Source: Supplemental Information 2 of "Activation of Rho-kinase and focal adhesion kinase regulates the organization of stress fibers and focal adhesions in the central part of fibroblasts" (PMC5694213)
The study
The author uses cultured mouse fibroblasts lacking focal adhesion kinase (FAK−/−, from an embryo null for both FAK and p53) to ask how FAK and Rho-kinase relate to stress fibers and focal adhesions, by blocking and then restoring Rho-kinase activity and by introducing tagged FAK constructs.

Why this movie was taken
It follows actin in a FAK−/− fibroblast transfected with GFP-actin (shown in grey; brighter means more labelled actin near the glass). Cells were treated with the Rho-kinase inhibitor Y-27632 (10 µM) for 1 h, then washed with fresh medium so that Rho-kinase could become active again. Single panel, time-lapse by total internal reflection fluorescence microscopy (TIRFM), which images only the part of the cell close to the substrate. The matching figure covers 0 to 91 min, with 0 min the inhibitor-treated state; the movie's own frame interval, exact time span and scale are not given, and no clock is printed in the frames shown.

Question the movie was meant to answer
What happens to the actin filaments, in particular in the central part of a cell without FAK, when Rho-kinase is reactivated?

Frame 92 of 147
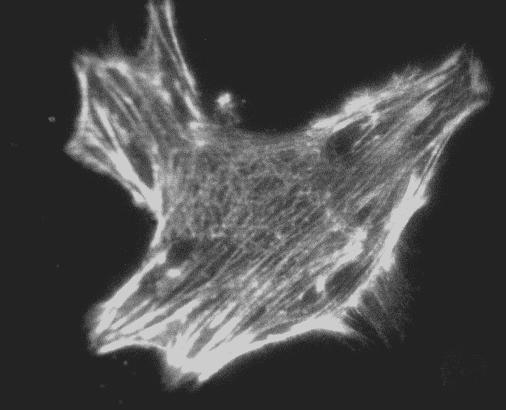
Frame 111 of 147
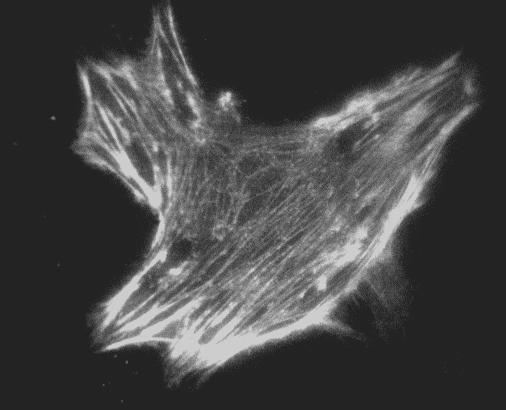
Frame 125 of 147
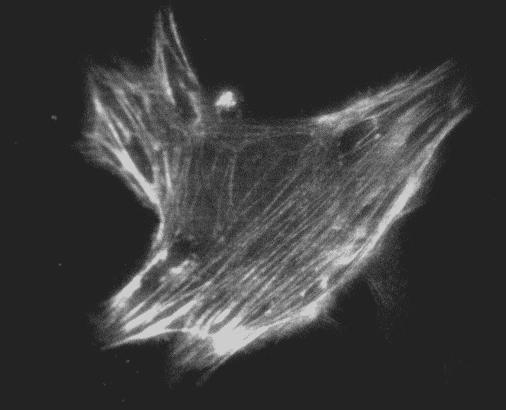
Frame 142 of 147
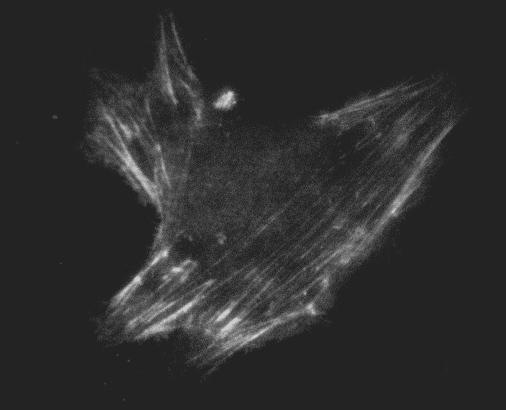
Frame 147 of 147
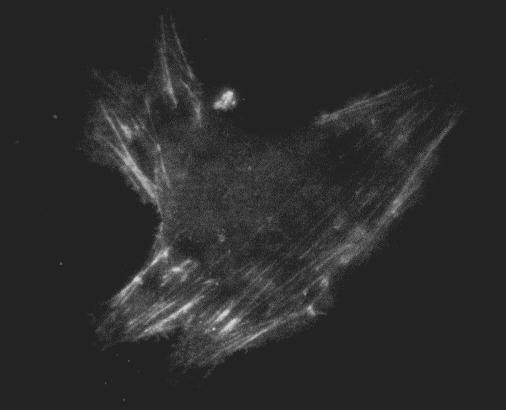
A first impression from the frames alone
Late actin loss spares short bars near the corners and empties the middle. Seen: as the cell dims, the long central filaments disappear, but short bright bars persist in the lower and upper fans, and the fragment outside the cell stays bright. Known: TIRF shows only structures close to the glass, and stress fiber ends sit at adhesions. Inference: fiber mid-spans may be lifting out of the TIRF zone as the contracting cell rounds up while their ends stay pinned, or fibers may disassemble from the middle outward. The two alternatives give opposite answers to the movie's question, because under lifting the central bundles would still exist above the imaged plane.

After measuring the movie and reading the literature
Late actin fading spares some left-side spots only
As one fibroblast recovers from a relaxing drug, its actin cables fade from a near-glass image mostly on the right and in the middle while a minority of bright actin spots on the left persist, and this single movie cannot tell whether the cables left the imaged layer, fell apart or were dimmed by a change in the optics.

This is one cell and one event, with no height measurement, so the cause of the fade cannot be settled here.

The movie follows actin near the glass in a FAK-null fibroblast as Rho-kinase recovers. The magnified companion movie is the same recording with a clock: frames 121-147 are 65-91 min, when the paper says central filaments disappear.

The first reader saw short bars in the left fans outlasting long cables. Some do. Of automatically picked bright spots, 25 of 72 in the left fans kept at least 80% of their brightness from frame 133 to 146, against 0 of 73 on the right. Among unclipped spots it is 15 of 55 against 0 of 68, and the difference survives brightness matching and a hidden display offset. But most left spots also weakened, 13 of 72 by more than half, and brighter spots survived better. My first hand-picked examples overstated the effect.

The pattern is not "ends spared, middle emptied". The right ends fade fastest: contrast loss is 0.011-0.013 per minute at the lower-left bars, 0.04-0.05 mid-span and 0.110 at the right tip. Loss follows left-right position, not distance from the edge, and one isolated fibre keeps its middle longest.

Some of the fade is not biological. From frame 121 to 131 debris and specks on bare glass dim by about 40-50%. Later they roughly hold while the diagonal cables and right tip keep falling. The debris had brightened earlier, and no useful speck lies on the right.

Three causes remain. Lifting of the lower surface is favoured, at about 0.45, because fibres fade in place without recoil, fibre-free pixels on the right also darken, from 23 to 8, while neighbouring central haze stays flat, and dark lobes open beside the centre. Disassembly fits the flat haze where central fibres vanish and the partial loss in the left fans. A tilt or beam drift fits the left-right gradient; flat central haze and steady diagonal sharpness speak against it but do not exclude it.

The paper reports the central loss and does not discuss depth; Fig. 4 crops out most bars and the right tip. Adhesions outlasting their fibres are known. What is left is a caution: a single TIRF movie, with a global dimming inside the key interval, cannot show that the filaments were lost. TIRF alternating with epifluorescence from 60 to 95 min, in several cells, would decide.

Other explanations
A. Disassembly with some adhesion-bound actin kept. For: central network thins to single fibres first, central haze flat, most left spots also weaken. Against: fibre-free signal falls on the right, no recoil, no consistent middle-outward order. About 0.25; a mixture is likely.
B. Optical change across the field (tilt, focus or beam-angle drift). For: left-right trend, proven global dimming at frames 121-131, and all useful specks lie left of x=230. Against: adjacent central haze stays flat while the diagonal empties, and diagonal sharpness is unchanged from frame 134 to 146 (0.425, 0.435; 0.303 in the known defocus at frame 54). Fan sharpness does dip and recover (0.377 at frame 60, 0.321 at 138, 0.381 at 146). About 0.25 after frame 134.
C. Photobleaching: does not predict kept left spots beside fading neighbours. About 0.03.
D. Clipping or display offset alone: left-right difference survives unclipped spots, brightness matching and added offsets. About 0.02.

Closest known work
PMC5694213 (source, opened and read): same recording; reports central disappearance only.
Nearest other paper opened: PMC7877910 (keyword passages): TIRF of transient ventral cortical stress fibres, often under the nucleus, in U2OS cells and MEFs; an adhesion can outlast its fibre and be reused. Differs: no FAK loss, no Y-27632 washout, no whole-cell fade.
PMC3718327 (keyword passages): review; under ROCK or myosin inhibition, arcs and ventral fibres go before adhesion-anchored dorsal fibres. Differs: inhibition, not recovery.
PMC9024655 (passages): same author, contracted fibroblasts with thicker fibres; no fade.
PMC4714978, PMC5311912, PMC3312244, PMC4285862: search results only, not opened.
Left as new: only the left-right graded fade with some kept left spots in this one cell, and the caution that global dimming falls in the key interval. Nine title/abstract searches found nothing on cables leaving the TIRF layer after washout; this is weak evidence of absence.

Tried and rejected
Hand-picked bars as proof of persistence: replaced by a census, which weakened it. "Ends spared, middle emptied" as a general rule: rejected. Photobleaching alone, and clipping or offset alone: rejected. Focus drift as sole cause: not supported by diagonal sharpness, with frame 54 as visible positive control, though fan sharpness did dip. Recoil or sliding: not seen. Local-minimum floor as evidence of lifting: could contain unresolved fibres, so repeated on fibre-free pixels. Debris as a brightness standard: imperfect, it brightened earlier. A displacement script failed and was rerun.

